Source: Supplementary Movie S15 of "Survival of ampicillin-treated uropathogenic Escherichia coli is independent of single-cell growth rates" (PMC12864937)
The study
The authors grow the clinical isolate CFT073 in microfluidic microchambers and follow single cells by time-lapse microscopy before, during and after ampicillin, to test which cell properties relate to survival.

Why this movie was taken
It belongs to the tests of efflux activity. The cells carry a chromosomal ptolC-mCherry transcriptional reporter; TolC is part of the AcrAB-TolC efflux pump. Red is mCherry (tolC expression), merged with phase contrast (grey). The medium is M9 with 0.2% glucose plus 40X αMG, a non-metabolizable glucose analog used to slow growth. Per the figure legend, ampicillin flows in at about hours 3-8 (50 µg/ml is the dose used in the study), then is washed out; exact times for this movie were not available. The large circle is the microchamber, the small inner circle a pillar supporting the overlying membrane. Single panel, 5 min between images, clock (h:min) from 00:00 to 21:00, scale bar 5 µm. White arrows mark selected cells; their meaning was not available.

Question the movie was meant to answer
Is a cell's tolC reporter level, before or during ampicillin, related to its fate?

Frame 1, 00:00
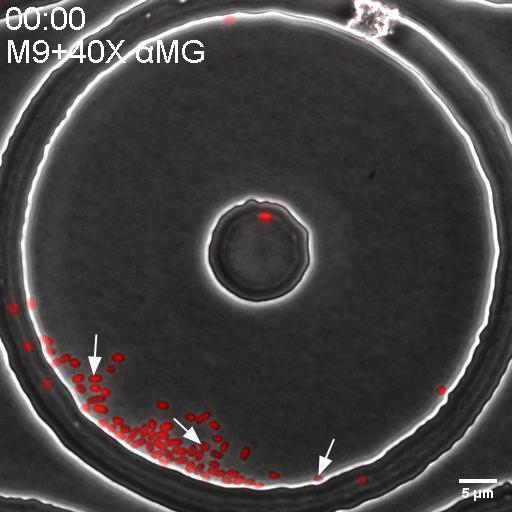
Each of these uropathogenic *E. coli* cells is enclosed by a peptidoglycan wall that must be cut and rebuilt as it grows. Ampicillin crosses the outer membrane through porins and blocks the transpeptidases (PBPs) that crosslink new wall. Cells that keep growing and cutting their wall then tend to lyse, while slow growth generally delays killing. AcrAB-TolC can oppose the drug by capturing β-lactams in the periplasm and expelling them through the TolC channel. The experiment asks whether cells with more *tolC* expression fare better. mCherry reports promoter activity rather than pumping, and because the protein is long-lived, its level reflects past expression balanced against dilution by growth.

The population is now in its pre-drug state, restrained by αMG, which competes with glucose for PTS uptake and accumulates as a phosphate that cannot be metabolized. The cells are short and ovoid, about 1-2 µm long, as expected for nutrient-limited *E. coli*, though one frame cannot give a growth rate. Most lie in a loose cluster along the chamber wall, with intact, phase-dark bodies and no filaments or obvious ghosts. Practically all express the reporter, with moderate variation: the arrowed cells range from bright to dim, although the dimmest sits at the wall, where optics make its level uncertain.

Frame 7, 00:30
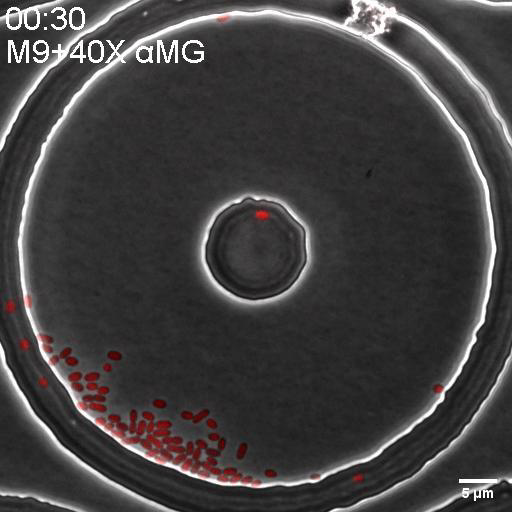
The cells are still growing under αMG, slowly, and their *tolC* reporter falls together across the population. Well-separated cells lengthen modestly over the half hour, and one elongated cell near the wall develops what looks like a division constriction. Wall synthesis is therefore still active, so ampicillin should have a target when it arrives.

mCherry dims gradually in nearly every clustered cell, with no obvious subgroup switching off. Growth dilutes a stable protein, so reduced promoter output could contribute, but this modest lengthening probably explains only part of the fall. Photobleaching or a focus change may add to it, since the bodies also look darker in phase. Cells stuck on the pillar and in the wall region keep more of their signal, which argues against a uniform lamp drop, though their optics and perhaps growth differ. The fall precedes the expected drug, so it need not be an ampicillin response. No cell visibly lyses.

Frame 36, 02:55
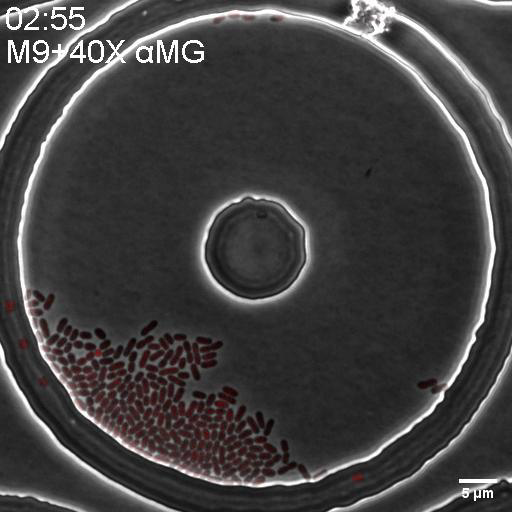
The population has moved into sustained growth before any drug is indicated. Repeated division expands the loose cluster into a packed monolayer with roughly three times as many cells, implying a doubling time of about 1.5 h, still restrained for *E. coli*. Two of the arrowed cells belong to this growth: one, above the cluster, divides by 01:10 and one of its daughters again near 02:25, and the dim one at the wall lengthens and divides near 02:05. The ovoid cells become longer rods, as expected of starved cells resuming growth, though their prior history is unknown.

Growth explains much of the falling *tolC* signal, because mCherry is shared among daughters faster than it is replaced. One small, round cell neither enlarges nor divides and stays bright while its proliferating neighbours dim, so it may be dormant or dead but intact; brightness here need not mean active transcription. The nongrowing cells in the wall region also lose about half their signal or more, so bleaching probably contributes.

The pillar cell keeps its full mCherry until 00:35 and then loses nearly all of it within five minutes, leaving a phase-dark body. It probably became permeable and leaked its cytoplasm.

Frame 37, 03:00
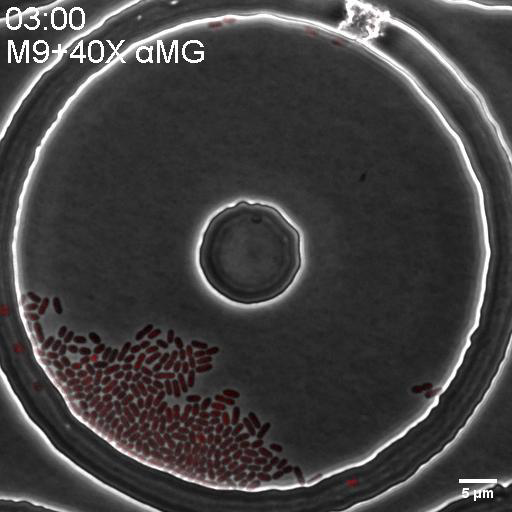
The population is still in its slow-growth, pre-drug state, and five minutes brings little change. At the earlier doubling time of about 1.5 h, cells would lengthen only about 4% over this interval, too little to judge here. The rods keep their shape and phase-dark bodies, with no bulging, lysis or new ghosts.

The cells do shift position: two near the far wall appear several micrometres further along it, a lone rod joins the small group at the cluster's edge, and neighbours within the loose front rearrange. These cells are therefore not firmly anchored; flagellar motility or flow could move them, so identity must be tracked through displacements.

The *tolC* reporter shows no clear change, and the small round cell stays much brighter than its neighbours. The label still names only αMG medium, so this is best read as a near-final baseline. Even if ampicillin were just arriving, lysis usually takes longer, because wall damage must first accumulate.

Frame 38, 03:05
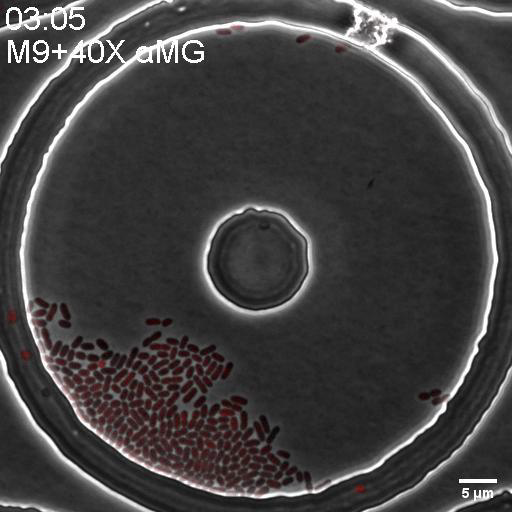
The population is still growing under αMG with intact walls. Its rods keep their size and phase-dark bodies, and the *tolC* reporter, including the bright, small round cell, shows no clear change.

One cell trapped in the wall region does change: over about ten minutes, ending now, it loses the rest of its already dim mCherry but remains as a phase-dark body, while its wall-region neighbours stay bright. This resembles the earlier pillar cell and probably means its envelope became permeable and soluble mCherry leaked out, although a focus change could contribute. The label still names drug-free medium, so ampicillin is not the obvious cause. Leakage may therefore account for some of the wall-cell fading I earlier attributed to bleaching.

Measured against the pillar, because the whole field shifts, a pair of rods now lies just beyond the cluster's front, and one cell at the far wall moves about 2 µm. Both fit loosely attached cells displaced by flow or motility.

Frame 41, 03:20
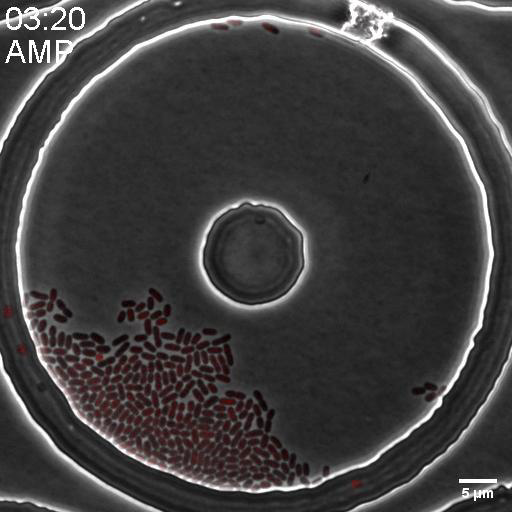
The population has now met ampicillin, with AMP labelled from 03:15, yet it shows no damage. All the rods keep smooth outlines and phase-dark bodies, without bulges, filaments or lysis. This delay is expected: the drug must first perfuse the chamber and cross the porins, and PBP inhibition kills only once continued wall cutting outruns repair, which slow growth postpones.

Division was still running when the drug arrived. A thin cell at the wall, descended from the dim arrowed cell, splits between 03:10 and 03:15, and its outer daughter swings off the wall as a short rod. That daughter is among the dimmest tenth of the population, though the wall's optics lower confidence. Otherwise the *tolC* reporter shows no clear change, including in the bright, small round cell. mCherry needs time to be made and mature, so an early induction would still be hidden, and these levels effectively remain the pre-drug baseline.

About ten rods now form a loose group beyond the cluster's front, far too many for the earlier pair to have produced by division, so cells must have moved there. One far-wall cell shifts several micrometres along the wall and back, favouring swimming over steady flow.

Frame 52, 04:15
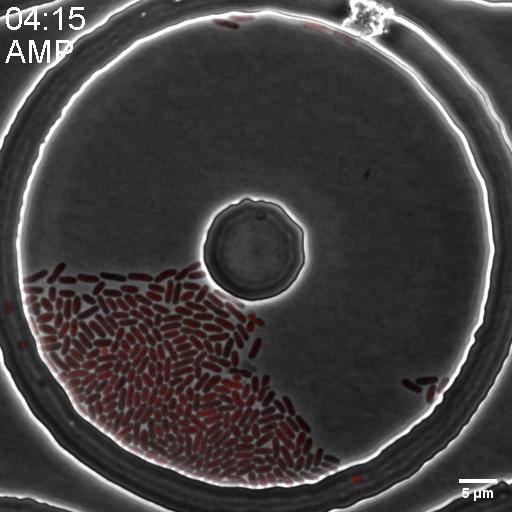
The population keeps growing through its first hour of ampicillin, but probably without dividing normally. The isolated group near the opposite wall shows this best: its few cells lengthen by roughly 1.4-1.5-fold without an obvious increase in number. That fits the earlier 1.5 h doubling time, so elongation seems barely slowed. Ampicillin binds several PBPs, and in other *E. coli* studies, inhibiting the division transpeptidase PBP3 blocks septation while side-wall growth continues. Elongation also drives the monolayer outward, and its cells fill the front's gaps as it reaches the pillar. Cells line up along a straight outer edge, perhaps confined by a flow or ceiling boundary.

No bulge or lysis is visible, so lethal wall damage has not yet accumulated.

*tolC*-mCherry looks modestly higher across the monolayer, while wall-region cells do not brighten, arguing against a stronger lamp. Growing cells must therefore be making mCherry at least as fast as they dilute it, perhaps through stress induction, though focus changes make this tentative.

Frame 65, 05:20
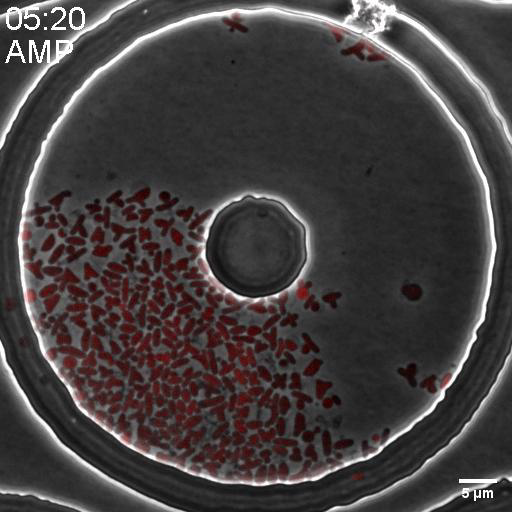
Ampicillin damage is now visible across most of the population, as walls fail locally while cells keep expanding. Scattered pale ghosts, emptied of mCherry, appear from about 04:25, roughly 70 min into the labelled exposure. By 04:50 many rods bulge, and by 05:20 most are Y-shaped, lemon-shaped or triangular. Many bulges sit near mid-cell, where in other *E. coli* studies hydrolases at the blocked division site open the wall and membrane pushes through. One branched cell beyond the front rounds into a body nearly 3 µm across, probably a spheroplast-like form that has lost wall-imposed shape. A minority escape deformation so far: some cells, including a long one near the chamber wall and one at the cluster's edge, lengthen as straight, narrow rods.

Most deformed cells stay phase-dark and retain mCherry, so bulging precedes lysis here. The front advances about 10 µm, but gaps widen, so displacement by swollen, poorly packing cells and probably lysis debris contributes as well as growth.

*tolC*-mCherry rises further, including in isolated cells, while wall-region cells do not brighten. The straight rod at the edge, very dim an hour ago, roughly triples its signal without bulging, so real induction is likely, although thicker cells and blocked division could also raise the signal elsewhere. Bright and dim cells alike deform, so no protective link shows yet.

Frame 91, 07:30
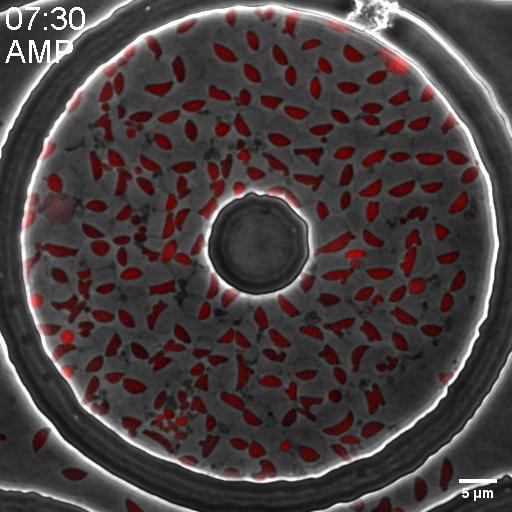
Most of the population outlasts wall failure as osmotically fragile, spheroplast-like cells rather than bursting. After 4 h of ampicillin, Y-shaped and branched rods have given way to lemon- and crescent-shaped bodies that stay phase-dark and keep mCherry. Each lies in a pale zone, with faint borders between neighbours. This suggests that the outer membrane has ballooned around a smaller cytoplasm, so part of the widening gaps I attributed to poor packing and debris was probably swollen envelope. That swelling would spread cells across the chamber, fastest between 05:40 and 06:45, although entry of displaced cells probably helps fill the far side.

Concentrated αMG may osmotically support these cells. Losses continue: debris accumulates, and one body near the wall swells to about 4 µm while its mCherry fades. A few cells have instead stayed narrow rods, among them a dim one near the wall and two short ones elsewhere, so wall damage is uneven.

*tolC*-mCherry rises in most intact cells but not in wall-region cells, supporting continued synthesis. The two short rods are now among the brightest cells; one has climbed several-fold since early exposure without rounding, which altered thickness alone would not explain. Because damage spans reporter levels, brightness does not yet predict recovery.

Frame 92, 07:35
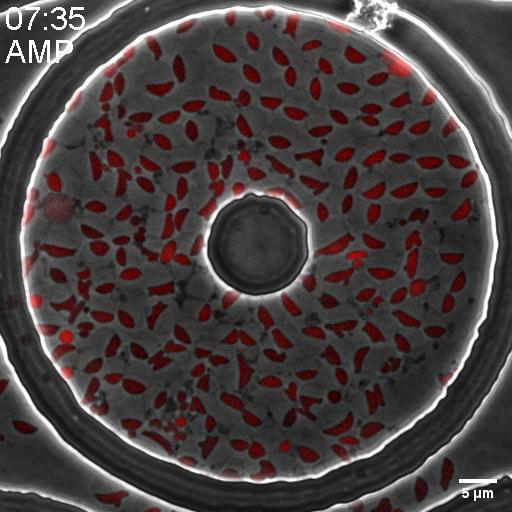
Ampicillin is now bursting individual fragile cells while most of their neighbours remain intact. At least two cells lose their cytoplasm within this five-minute interval: a triangular cell near the chamber wall and a rounded one between the pillar and the far wall. Each leaves only dark fragments without mCherry. A cell beside the pillar also disappears, and several small bodies in a debris-rich cluster lose their signal, though lysis is less certain there. Such sudden loss suggests that turgor ruptured an inner membrane no longer supported by enough crosslinked wall, unlike the large pale body, which keeps its faint signal.

Next to the lost triangular cell, a survivor becomes a sharp half-moon with its flat face toward the vacated space. Its swollen envelope has probably expanded or rearranged there, reshaping the cytoplasm.

Both lysed cells carried clear *tolC* reporter signal, the rounded one fairly bright, so strong expression did not guarantee survival. Elsewhere, mCherry is essentially unchanged.

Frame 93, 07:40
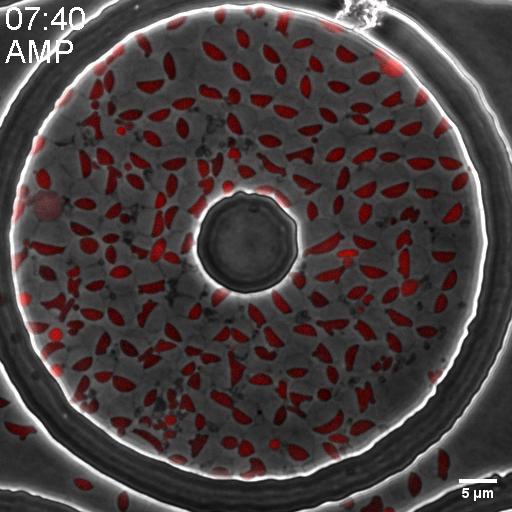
Most fragile cells remain intact after nearly 4.5 h of ampicillin, while isolated losses continue. Between the large pale body and the pillar, a lobed, partly fragmented cell loses its mCherry and leaves dark debris within five minutes, so its inner membrane has probably ruptured. A round body and several lemon-shaped cells beside it keep their cytoplasm, which suggests that failure depends on each cell's own wall and turgor rather than spreading through the layer. The large pale body keeps its size and faint signal, so it seems to be a metastable, leaky remnant.

Most chamber cells keep their spacing once the shared field shift is removed, while cells outside the chamber slide independently. The inside cells are thus probably held by their ballooned outer membranes, whose faint borders still meet.

The lost cell's *tolC* signal was not unusual for the population, and other intact cells show no clear change, so this event gives no protective pattern.

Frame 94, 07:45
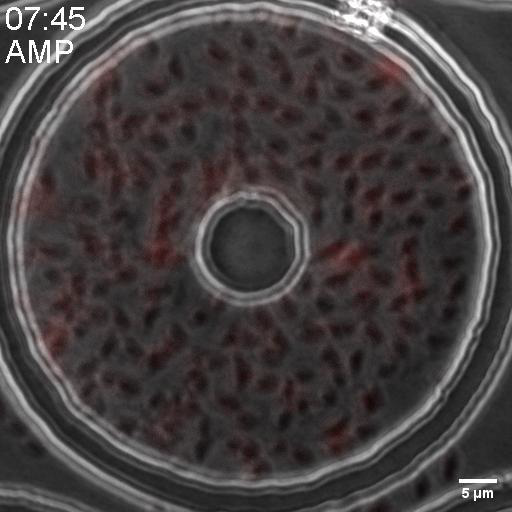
The population shows no interpretable biological change in these five minutes. Focus is lost, blurring even the inert chamber wall and pillar, so the apparent collapse of *tolC*-mCherry cannot be read as lower expression or mass leakage.

Phase-dark bodies still occupy most of the earlier cell positions with much the same spacing, both around the pillar and toward the far wall. Most cells therefore probably remain in place, as expected if their swollen envelopes still hold them. A synchronous burst across the chamber would also be hard to reconcile with the isolated, cell-by-cell failures seen until now, and should have scattered or emptied many bodies.

Individual lysis, the lemon and half-moon outlines, and the fate of the large pale body cannot be judged here. Ampicillin is still labelled, so scattered losses may be continuing unseen. The 07:40 reporter levels remain the last reliable ones for comparing cells until focus returns.

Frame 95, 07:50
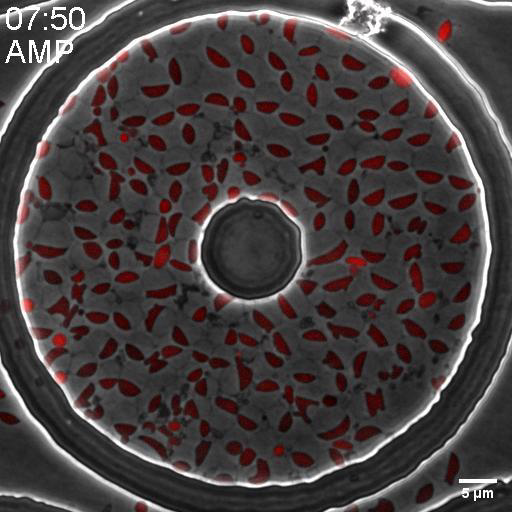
Nearly all the fragile cells have come through the unfocused interval with their cytoplasm still enclosed. *tolC*-mCherry is back inside lemon- and half-moon-shaped bodies that match the earlier ones cell for cell, which confirms that neither mass lysis nor a collapse of expression occurred. Isolated failures did continue between 07:40 and 07:50: the large pale body at the wall has lost its last mCherry and shrunk to a dark remnant, ending its metastable state, and a cell beside the pillar has become debris.

Faint polygonal borders again surround many bodies, with some sharp cytoplasmic tips reaching toward them. This supports swollen outer membranes pressed together, each holding an inner membrane that probably stays attached at a few points while the periplasm expands. Beside the collapsed pale body, such compartments contain no mCherry, so the outer envelope may outlast the cytoplasm it held.

A few small, round bodies are brighter than the lemon-shaped cells, but compact or thicker cytoplasm could cause this without higher *tolC* transcription. Two short, narrow rods are also unusually bright, and there thickness is a poor explanation. Recovery can only be tested after washout.

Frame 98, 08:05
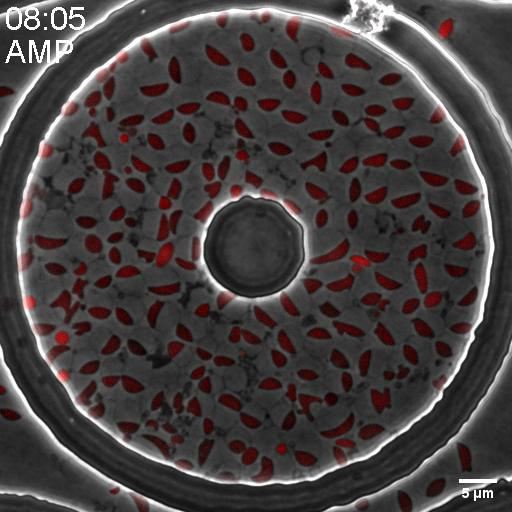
Ampicillin keeps bursting fragile cells one at a time. Most neighbours stay enclosed after nearly 5 h, so failure still appears to depend on each cell's own wall and turgor. By 07:55 a small, bright, round body near the debris cluster loses its mCherry. By 08:00 a large, bright body at the chamber wall has also vanished, and a cell at the far margin has emptied, leaving a pale, round ghost. By 08:05 an elongated cell between the pillar and far wall has become dark fragments while the cells beside it keep their cytoplasm. This is probably inner-membrane rupture, although the wall body could have detached.

Cells near that vacated wall site shift up to about 1 µm toward it beyond the field shift, which suggests that pressed-together envelopes relax into freed space.

Two losses were among the brightest bodies, so strong *tolC*-mCherry signal again did not guarantee persistence, though rounding and wall optics inflate brightness. Survivors' reporter levels show no clear change.

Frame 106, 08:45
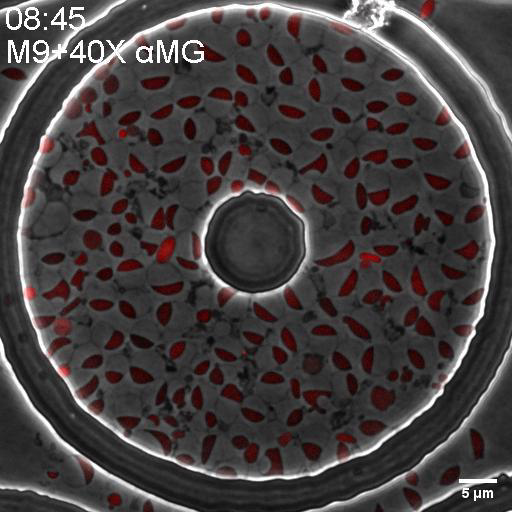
Ampicillin is now being washed out, with drug-free αMG medium labelled by 08:20, but the surviving fragile cells neither regrow nor regain rod shape. Most remain lemon- or half-moon-shaped at much the same size within their pale envelopes. This lag is expected: ampicillin acylates PBPs covalently, so wall repair probably needs uninhibited enzyme and time to rebuild the sacculus. The few cells that stayed narrow rods through the drug, one dim beside a triangular cell near the wall and two bright, still keep that shape, so part of their wall evidently held.

Losses continue after the switch. Dark debris replaces cells between the pillar and the debris-rich side, including a bright rounded body, while a cell at the far wall leaves a pale ghost. Other cells swell. Before washout, a bright sphere near the wall widens from about 1.8 to 2.6 µm and fades within five minutes, then stays stable; dilution with partial leakage could explain this. A lobed cell rounds up to about 3 µm by 08:30, and a lemon-shaped one probably becomes a faint sphere by 08:45.

Survivors' *tolC*-mCherry drifts only slightly downward, by about 5%, and bright cells are again among those lost or swollen.

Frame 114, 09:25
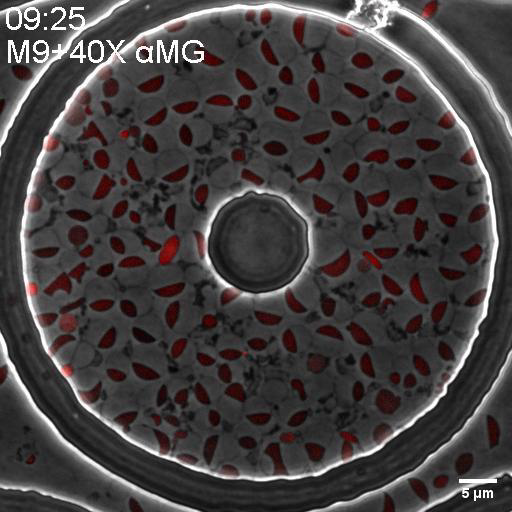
Ampicillin damage keeps killing fragile cells more than an hour after the washout label, at scattered sites, and no lens-shaped or triangular cell visibly regrows. With drug-free medium flowing, continued failure suggests that the weakened sacculus and acylated PBPs have not been repaired in time, though some drug could linger. A few cells that never lost their rod shape remain intact, including a narrow, rather dim rod near the chamber wall and two very bright short ones, one of which has lengthened slightly to about 3.5 µm. These are the best candidates for regrowth, but none has divided.

Death now resolves into two steps. Near the debris-rich side, one lemon-shaped cell and one triangular cell lose mCherry by 09:00, leaving round ghosts that collapse into dark fragments by 09:10 and 09:20. The inner membrane probably ruptures first, spilling cytoplasm into the swollen outer envelope, which then gives way; this supports the earlier inference that the envelope outlasts its contents. A large, empty ghost at the wall also disappears by 09:00. Several bodies along the pillar vanish between 09:10 and 09:20, by lysis or detachment.

Most lost cells had ordinary *tolC* signal. One bright, smooth oval cell beside the pillar persists, but survivors span the reporter range, so brightness still does not predict fate.

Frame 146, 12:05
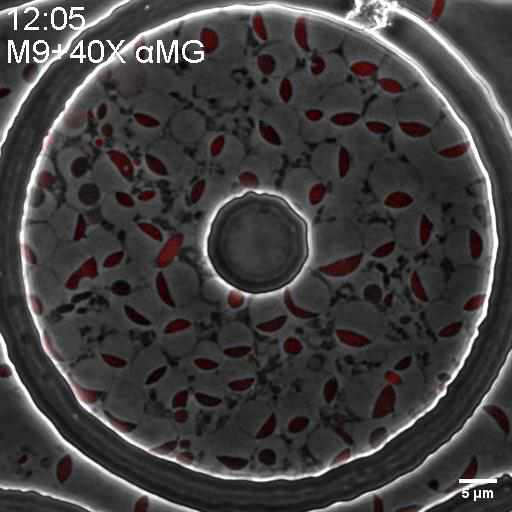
A rare cell has escaped the damage and resumed proliferation. Near the chamber wall, the narrow, dim rod constricts, separates into two cells by about 10:20, and becomes about four short rods by 12:05, near the pre-drug pace, so it can evidently build and septate its wall again. Followed backward, this rod stayed straight throughout ampicillin and descends from the neighbourhood's arrowed cell; its *tolC* signal was near the population median when the drug arrived and in the lowest quarter by 09:25.

The two bright rods take opposite courses. One beyond the pillar constricts as if dividing, then loses all its mCherry between 10:40 and 10:45, leaving an inert, phase-dark pair; membrane failure is likely, so rod shape and high signal together did not guarantee survival. The one at the wall lengthens from about 2.6 to 3.2 µm and is constricting by 12:05, while its signal falls about fourfold. Dilution by that growth cannot account for so large a fall, so bleaching, turnover or leakage probably adds to it.

Most other cells deteriorate: intact bodies fall by nearly half, leaving debris. Survivors' pale envelopes widen to about 5-6 µm, with cytoplasm pressed into lens shapes between them. Several spheres fade but persist, favouring gradual leakage over bursting.

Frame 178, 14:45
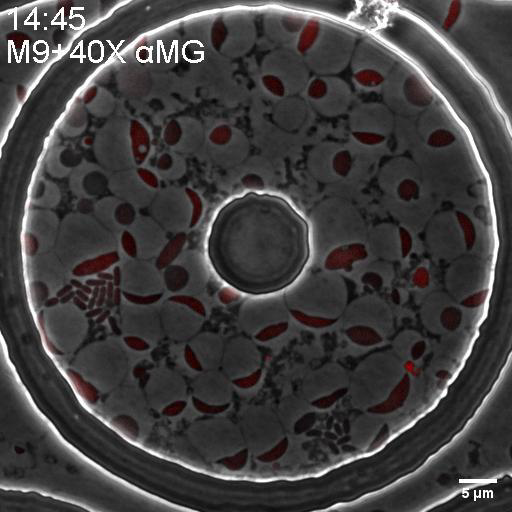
The surviving lineage now grows exponentially, so wall synthesis and division are fully restored in its descendants. Near the chamber wall, four or five short rods become about 25, roughly one doubling per 60-70 min, somewhat faster than the population before the drug but close to the 70-80 min between divisions of individual cells then. They pack against neighbouring swollen envelopes, which seem to shape the microcolony's edges.

The bright rod at the opposite wall founds a second lineage: it separates into two by about 12:30 and reaches about a dozen ovoid rods by 14:45. It descends from the dim arrowed wall cell, was among the dimmest cells when ampicillin arrived, and became one of the brightest during exposure. Its descendants are now almost dark, since they divide without replacing mCherry, whereas the first lineage's signal is no lower than before. High reporter at drug arrival was therefore unnecessary for regrowth.

On the far side of the pillar, a swollen, fading round cell extends a narrow, rod-width outgrowth from about 12:15 that appears pinched off by 14:00. In other work, *E. coli* spheroplasts made with a β-lactam regain rods through such tubular protrusions (PMC10602287), so this may be recovery from a wall-damaged state.

Elsewhere, losses continue and envelopes swell to 7-8 µm. The oval beside the pillar dims without dividing, favouring damage over recovery.

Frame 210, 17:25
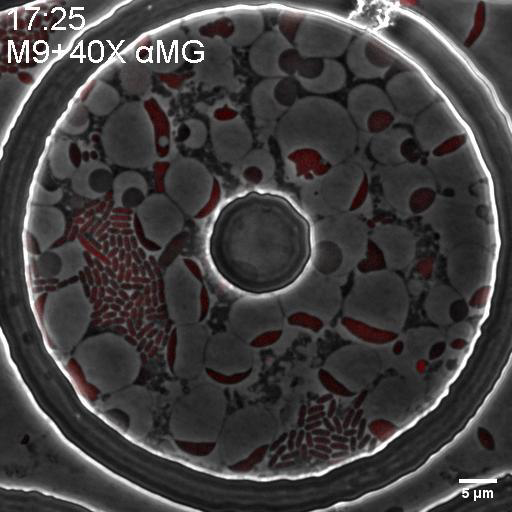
Both recovered lineages now proliferate fast enough to retake space from the damaged cells. The first grows from about 25 to roughly 150 rods, about one doubling per hour, and the second reaches about 45-50. A dense group of rods also appears outside the chamber. On the far side of the pillar, the swollen round cell sheds more small, rod-width bodies; it bursts at about 16:20, but they persist and a few short rods lie there by 17:25. A second swollen cell nearby sheds small round bodies from about 15:45.

The first colony's expansion appears to displace and flatten nearby envelopes. Beside it, a long, strongly labelled cell empties between 15:10 and 15:15, its hollow envelope stands ten minutes longer, then collapses, and colony rods occupy the gap at once. They were therefore pushed in rather than descended from that cell. One rod at this margin lengthens from about 3 to 5.5 µm without dividing and brightens.

*tolC*-mCherry rises in both lineages despite division, so the second one's near-darkness was temporary. Both are making new reporter, and their present levels cannot reveal their founders' expression during ampicillin.

Most nondividing survivors still deteriorate: several spheres lose mCherry but stay phase-dark, indicating leakage, and one envelope reaches about 10 µm. Cells with strong signal remain among them without recovering.

